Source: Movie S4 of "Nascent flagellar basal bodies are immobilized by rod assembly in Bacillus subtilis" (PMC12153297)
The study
The authors use fluorescent fusions to flagellar proteins, time-lapse TIRF microscopy and particle tracking to study where basal bodies, the membrane-embedded bases of flagella, are placed in this rod-shaped bacterium and whether they move.

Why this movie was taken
It is part of a control for using the C-ring protein FliM as a marker of basal bodies. Live cells of a strain mutated for the flagellar rod (DB1413) carry FliM-HaloTag, stained with Janelia Fluor 549 (magenta), and FliF-mNeonGreen, a fusion to the transmembrane basal body protein FliF (green). This file shows only the magenta FliM channel; companion movies show the green channel and the merge. Cells lie on an agarose pad and are imaged by TIRF, near the coverslip. Single panel; the authors added a white arrow to mark a spot of interest. One image every 250 ms for 1 min. Scale bar 2 µm.

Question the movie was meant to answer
How do FliM-HaloTag spots, including the one at the arrow, behave over one minute, for comparison with FliF in the same cells?

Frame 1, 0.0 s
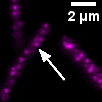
The flagellar basal body is a rotary motor built from the membrane outward. FliF forms the ring in the cytoplasmic membrane, and FliM, with FliG and FliY, forms the C-ring beneath it, which generates torque and switches rotation direction. In a normal cell the rod then grows from the FliF ring through the thick peptidoglycan and connects to the hook and filament. These cells are mutated for the rod, so their basal bodies probably lack that link through the wall. The experiment asks whether such incomplete structures stay put or move in the membrane, and whether FliM behaves as FliF does.

At the start, FliM is already concentrated in discrete spots along all three rods, so C-ring assembly apparently does not need a complete rod. The spots are scattered along the cell body, as expected for this peritrichous bacterium, and the arrowed one sits close to several neighbours. The brightest patch, near the end of one cell, is elongated and probably contains several unresolved basal bodies. Fainter FliM between spots may be unassembled subunits or structures farther from the coverslip. One still image cannot show mobility, and without the FliF channel a spot is only a presumed basal body.

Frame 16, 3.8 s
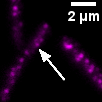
The presumed basal bodies hold their places over these first four seconds. The arrowed FliM spot keeps its position relative to its two close neighbours, and the well-separated spots farther along the same cell keep their spacing. The only common displacement is a few hundredths of a micrometre, shared by all three cells, so it is drift rather than movement in the membrane. A small protein diffusing freely in a bacterial membrane would typically cross several tenths of a micrometre or more in this time. These FliM assemblies are therefore slow or confined here even though the rod is mutated. Their large size, or contacts with the wall or other proteins, could explain this, but slow diffusion might emerge only over the full minute.

Several spots in the arrowed cell are dimmer, and one near its tip is now hard to separate from the diffuse FliM. Photobleaching or a slight focus change is likelier than C-ring disassembly, though FliM exchange cannot be excluded.

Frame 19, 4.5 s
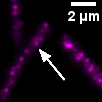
The presumed basal bodies remain confined over this short interval. All three cells shift together by about 0.07 µm, mostly in the last quarter second, so the pad or stage moved and the FliM assemblies were carried along. After allowing for that, the separate spots along the arrowed cell keep their spacing, as do the spot at its tip and the large cluster near the end of the neighbouring cell.

The arrowed FliM spot ends about 0.05 µm closer to its neighbour across the cell width, and the two are now harder to separate. That is well below the optical resolution, and overlapping dim spots can mimic such a shift, so it may be a small displacement within the membrane or just noise; later frames must show whether it continues. The paired spots in the neighbouring cell blur and sharpen from image to image without lasting change, which gives no evidence that C-rings are merging or coming apart.

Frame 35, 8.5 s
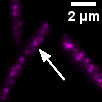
The arrowed FliM assembly moves within the membrane. It slides about 0.1 µm away from the arrow-facing flank, almost straight across the cell width, and most of the move falls between about 6 and 8.5 s. The tip spot and the two separate spots farther along the same cell change by only about 0.02 µm over the same seconds, so neither pad drift nor a shift of the whole cell explains it. The peak keeps nearly its full brightness as it moves and the place it leaves darkens, which fits a complex changing place better than uneven bleaching of overlapping spots. FliF in the companion movie makes a matching shift at the same time, so the membrane ring and the C-ring probably travel together as one basal body.

A FliF–C-ring complex without a rod through the wall could probably shift like this. The step is below optical resolution and there is only one so far, so it shows mobility without yet telling free diffusion from a short hop between two sites.

The neighbouring cell's cluster and paired spots keep their places and only flicker. The next spot along the arrowed cell dims without moving, as bleaching or a slight loss of focus would produce, and neither requires loss of a C-ring.

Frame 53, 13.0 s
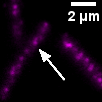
The arrowed FliM assembly stays at the site it has just reached, about 0.13 µm inward from where it began. All three cells shift together by about 0.06 µm, mostly in the last quarter second, and the arrowed spot moves with the tip spot and the separate spots farther along its cell. Apart from that its position neither creeps on nor returns. Steady diffusion would tend to increase the displacement over these extra seconds, so a short move followed by a pause fits better. What holds it is a guess: without a complete rod, contact with the wall's inner face or with other proteins could do it.

The neighbouring cell's end cluster, single spot and elongated patches also keep their order and spacing. The patches change shape from image to image, probably because few photons come from several unresolved C-rings. FliM near the arrowed spot, toward the cell tip, looks more diffuse in the last image. A brief drop in focus or photon noise would explain that, and the frames give no evidence of disassembly. Over thirteen seconds, then, the presumed basal bodies differ: most have not moved, and one has.

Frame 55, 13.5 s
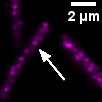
The C-rings near the arrow persist. The FliM that looked diffuse toward the cell tip resolves again into two fainter spots beside the arrowed one. The next spot along the cell also regains contrast, the signal rises by about a tenth, and substructure sharpens in all three cells together, within the last quarter second. Separate cells would hardly assemble C-rings in such synchrony, so a brief return to better focus or illumination is the likely cause, and the C-rings were there all along.

The arrowed assembly shifts by about 0.05 µm, but the tip spot moves almost as far in the same direction and the other spots keep their order and spacing, so it makes no further move of its own in this half second. In the sharper image it still stands near the middle of the cell width, away from the arrow-facing flank. Its earlier inward shift therefore does not depend on a blurred image and is a lasting change of place.

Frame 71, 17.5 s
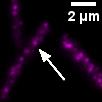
The arrowed FliM assembly remains at its new site. It stays within a few hundredths of a micrometre and keeps its spacing from the tip spot and the next two spots along its cell. The small common shift in all three cells is again drift. After its one inward move this presumed basal body has now paused for about nine seconds, so even without a complete rod it does not travel steadily through the membrane.

The two fainter neighbours toward the tip lose contrast within about a second and in many single images blend into diffuse FliM. Taken over a second or so, however, each is still there at its own place, on either side of the cell width. They are probably small or few-fluorophore assemblies whose contrast rises and falls with photon noise and focus while dye slowly bleaches. FliM exchange could add to this, but no neighbour can be seen leaving the group, and the tip spot, the pair in the upper cell and the spots in the other neighbour remain distinct.

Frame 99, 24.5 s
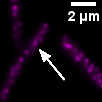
The arrowed FliM assembly stays where it is for another seven seconds. It shifts by about 0.07 µm, but the tip spot, the next two spots along its cell and the single spot in the neighbouring cell shift by similar amounts in roughly the same direction, so this is mostly drift. Over 24 s its own net displacement is about 0.13 µm, and nearly all of it came in the single inward move before 8.5 s. If the motion were free, that would imply a diffusion coefficient of only about 2 × 10⁻⁴ µm²/s. In *E. coli*, small membrane proteins diffuse at about 0.1–0.4 µm²/s (PMC4276291), hundreds of times faster. A large complex held for long periods by its surroundings, perhaps the wall, and released only occasionally seems likely.

The arrowed spot loses some contrast and now partly blends into FliM on its tipward side. The neighbouring cell's end cluster and the lower member of the upper cell's pair also dim without moving away. Gradual loss in separate cells favours photobleaching. It does not require C-ring disassembly.

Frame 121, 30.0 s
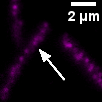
Most presumed basal bodies are still fixed halfway through the minute. The two spots farther along the arrowed cell and those in both neighbouring cells share a shift of about 0.06 µm, nearly all in the last quarter second, which is drift. Beyond that drift, the arrowed FliM assembly creeps about 0.05 µm farther inward late in the interval. FliF in the companion movie does the same, so this is probably a small real wander around its site.

In single images the arrowed assembly now often merges with its tipward neighbours into one ridge, because it has dimmed to about half its starting contrast while the nearest neighbour has not. Taken over a second or so it is still a separate peak. The two-part patch in the neighbouring cell evens out as its brighter half fades, with little change in spacing. The tip spot and the next two spots along the arrowed cell also dim in place. Photobleaching remains the simplest cause, since all three cells fade. In *E. coli*, however, part of the FliM in working motors exchanges with a free pool, and the FliM–FliN unit does so over about 45–90 s (PMC4161238), so some subunits could be swapping here too.

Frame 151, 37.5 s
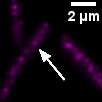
The arrowed FliM assembly still holds the site it reached at about 8.5 s. It wanders a few hundredths of a micrometre farther inward at 31–33 s and then comes back, while the cell's tip spot, the brighter spot farther along and the end cluster of the neighbouring cell hardly move, with almost no pad drift. This presumed basal body has therefore spent about 29 s close to one place after a move that took only a few seconds. Such a long pause suggests that something other than a complete rod can hold it, perhaps contact with the wall or other proteins, though the frames do not show what.

The arrowed assembly also stands apart again as a compact spot, and the neighbouring cell's broad patch regains a central peak, so bleaching alone does not set their contrast from image to image; focus, photon noise or fluctuating FliM near the membrane could. The dim spot next along the arrowed cell and the single spot in the neighbouring cell fade and reappear in place, ending dim. Such flicker is not evidence that C-rings disassemble.

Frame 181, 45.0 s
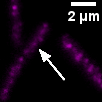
The arrowed FliM assembly stays at its inner site to 45 s, although it is now dim. In some single images it is only a faint ridge, as around 40.0 s and again after 42.5 s. In others it is a distinct peak, and over a second or so it keeps roughly three quarters or more of its contrast at 37.5 s. Its position changes by only a few hundredths of a micrometre. The basal body has therefore neither left nor clearly lost its C-ring; few active dyes and photon noise would make it flicker like this. The neighbour toward the arrow-facing flank is by now about as bright, which is why the arrowed one no longer dominates the group.

The dim spot next along the cell also sinks into the diffuse FliM in single images without moving. The arrowed cell's tip spot and the next brighter spot, and the spots in both neighbours, shift by about 0.05 µm or less. The neighbouring cell's single spot regains contrast in place, so its dimness at 37.5 s was not C-ring loss.

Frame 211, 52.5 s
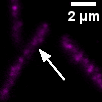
The arrowed FliM assembly is still at its inner site, about 44 s after it arrived. It is clearest at 46 to 47.5 s, and between about 50 and 52.5 s it edges roughly 0.05 µm toward the cell tip, where it overlaps its neighbours and looks like part of one broad patch. FliF in the companion movie edges the same way, so the basal body probably shifts slightly as a whole. This is little more than the uncertainty for so dim a spot, and it does not amount to travel along the cell.

The other presumed basal bodies stay put. The upper cell's brighter spot, the neighbouring cell's end cluster and the arrowed cell's tip spot shift by only about 0.05 µm or less and keep most of their contrast. The upper cell's lower spot fades by about a third in place, while the patch beyond the neighbouring cell's single spot stays bright and ends more compact. Bleaching with differing numbers of active dyes would make the fading uneven in this way, and local FliM exchange remains possible.

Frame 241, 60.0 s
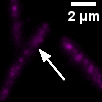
The arrowed FliM assembly moves again. At about 53–54 s it leaves the site it had held for some 45 s: within about a second the FliM peak there falls by roughly half, far more than at any other spot in those seconds, and does not come back. Bleaching is an unlikely cause, because FliF in the companion movie, with a different label, disappears from the same place in the same second. The FliF spot reappears about 0.16 µm back toward the arrow-facing flank, close to where it began. The FliM there is too dim to localise, but its balance shifts the same way, leaving a broad patch dominated by the neighbours. A rod-mutant basal body can thus be released after a long pause and relocate within about a second.

The other presumed basal bodies stay within about 0.05 µm of their places: the neighbouring cell's end cluster and single spot, the upper cell's bright spot, and the two spots farther along the arrowed cell. The tip spot dims further but still stands out over a second or so. The patch that was compact at 52.5 s weakens and spreads. These slower losses fit photobleaching.

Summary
Each flagellar motor grows outward from a FliF ring in the membrane, with FliM in the C-ring beneath it and the rod later linking it through the wall. In these rod mutants FliM still forms discrete spots in all three cells at 0.0 s, so C-ring assembly apparently does not need a complete rod.

The arrowed FliM spot moves in two steps separated by a long pause. Between about 4 and 8.5 s it slides about 0.13 µm from the arrow-facing flank toward the middle of the cell width. It then stays near that site for about 45 s, wandering by roughly 0.05 µm and dimming. At 53–54 s it leaves within about a second, and only a broad patch of FliM from it and its neighbours remains at 60.0 s.

Well-separated spots, such as the bright one in the upper cell and the two farther along the arrowed cell, stay within about 0.05 µm all minute once shared drift is removed. Most spots fade gradually in place, as photobleaching would cause; single images flicker around that trend.

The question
FliM spots without a complete rod are mostly stationary, but the arrowed one is mobile. Its motion is intermittent, mainly across the cell, and small: it does not travel far along the cell.

The companion FliF movie of the same cells answers the comparison. About three quarters of FliM spots have a FliF spot beside them once the channels are aligned. At the arrow, FliF makes the same inward shift, pauses, and leaves at the same second, reappearing about 0.16 µm back, near its starting place. FliM and FliF therefore move together, which supports FliM as a marker of basal bodies. The final position rests on FliF, because FliM is too dim by then.

One moving spot cannot show that rod loss causes mobility. In the wild-type companion movie, 27 of 29 tracked spots end within 0.04 µm of where they began, and the arrowed one moves about 0.3 µm. Many cells of each strain would have to be compared.

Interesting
1. The arrowed basal body rests for about 45 s between moves lasting about a second to a few seconds. Something besides a complete rod may hold it, perhaps a partial rod or contact with the wall. Recent work on *B. subtilis* is described as proposing that early basal bodies move in the membrane while the growing rod probes the wall for pores (PMC13584718). That the movement is intermittent is clear for this spot; what holds it is not known. Tracking many spots in mutants blocked at different rod steps, with dwell times measured, would test it.

2. FliM spots fade unequally. In the upper cell the bright spot keeps about 70% of its contrast over the minute, while its close neighbour keeps about 40%. They may contain different numbers of C-rings or active dyes, or exchange FliM at different rates. The difference is clear, its cause is not. Bleaching-step counts, FRAP and fixed-cell controls would test this.

3. FliM sits at or near visible cell ends, although flagella are characteristically absent from the poles of *B. subtilis* (PMC12327844). Rod loss might relax placement, or the ends may be unresolved division sites. Confidence is low. Membrane staining and mapping many cells, with and without FlhF or FlhG, would test it.

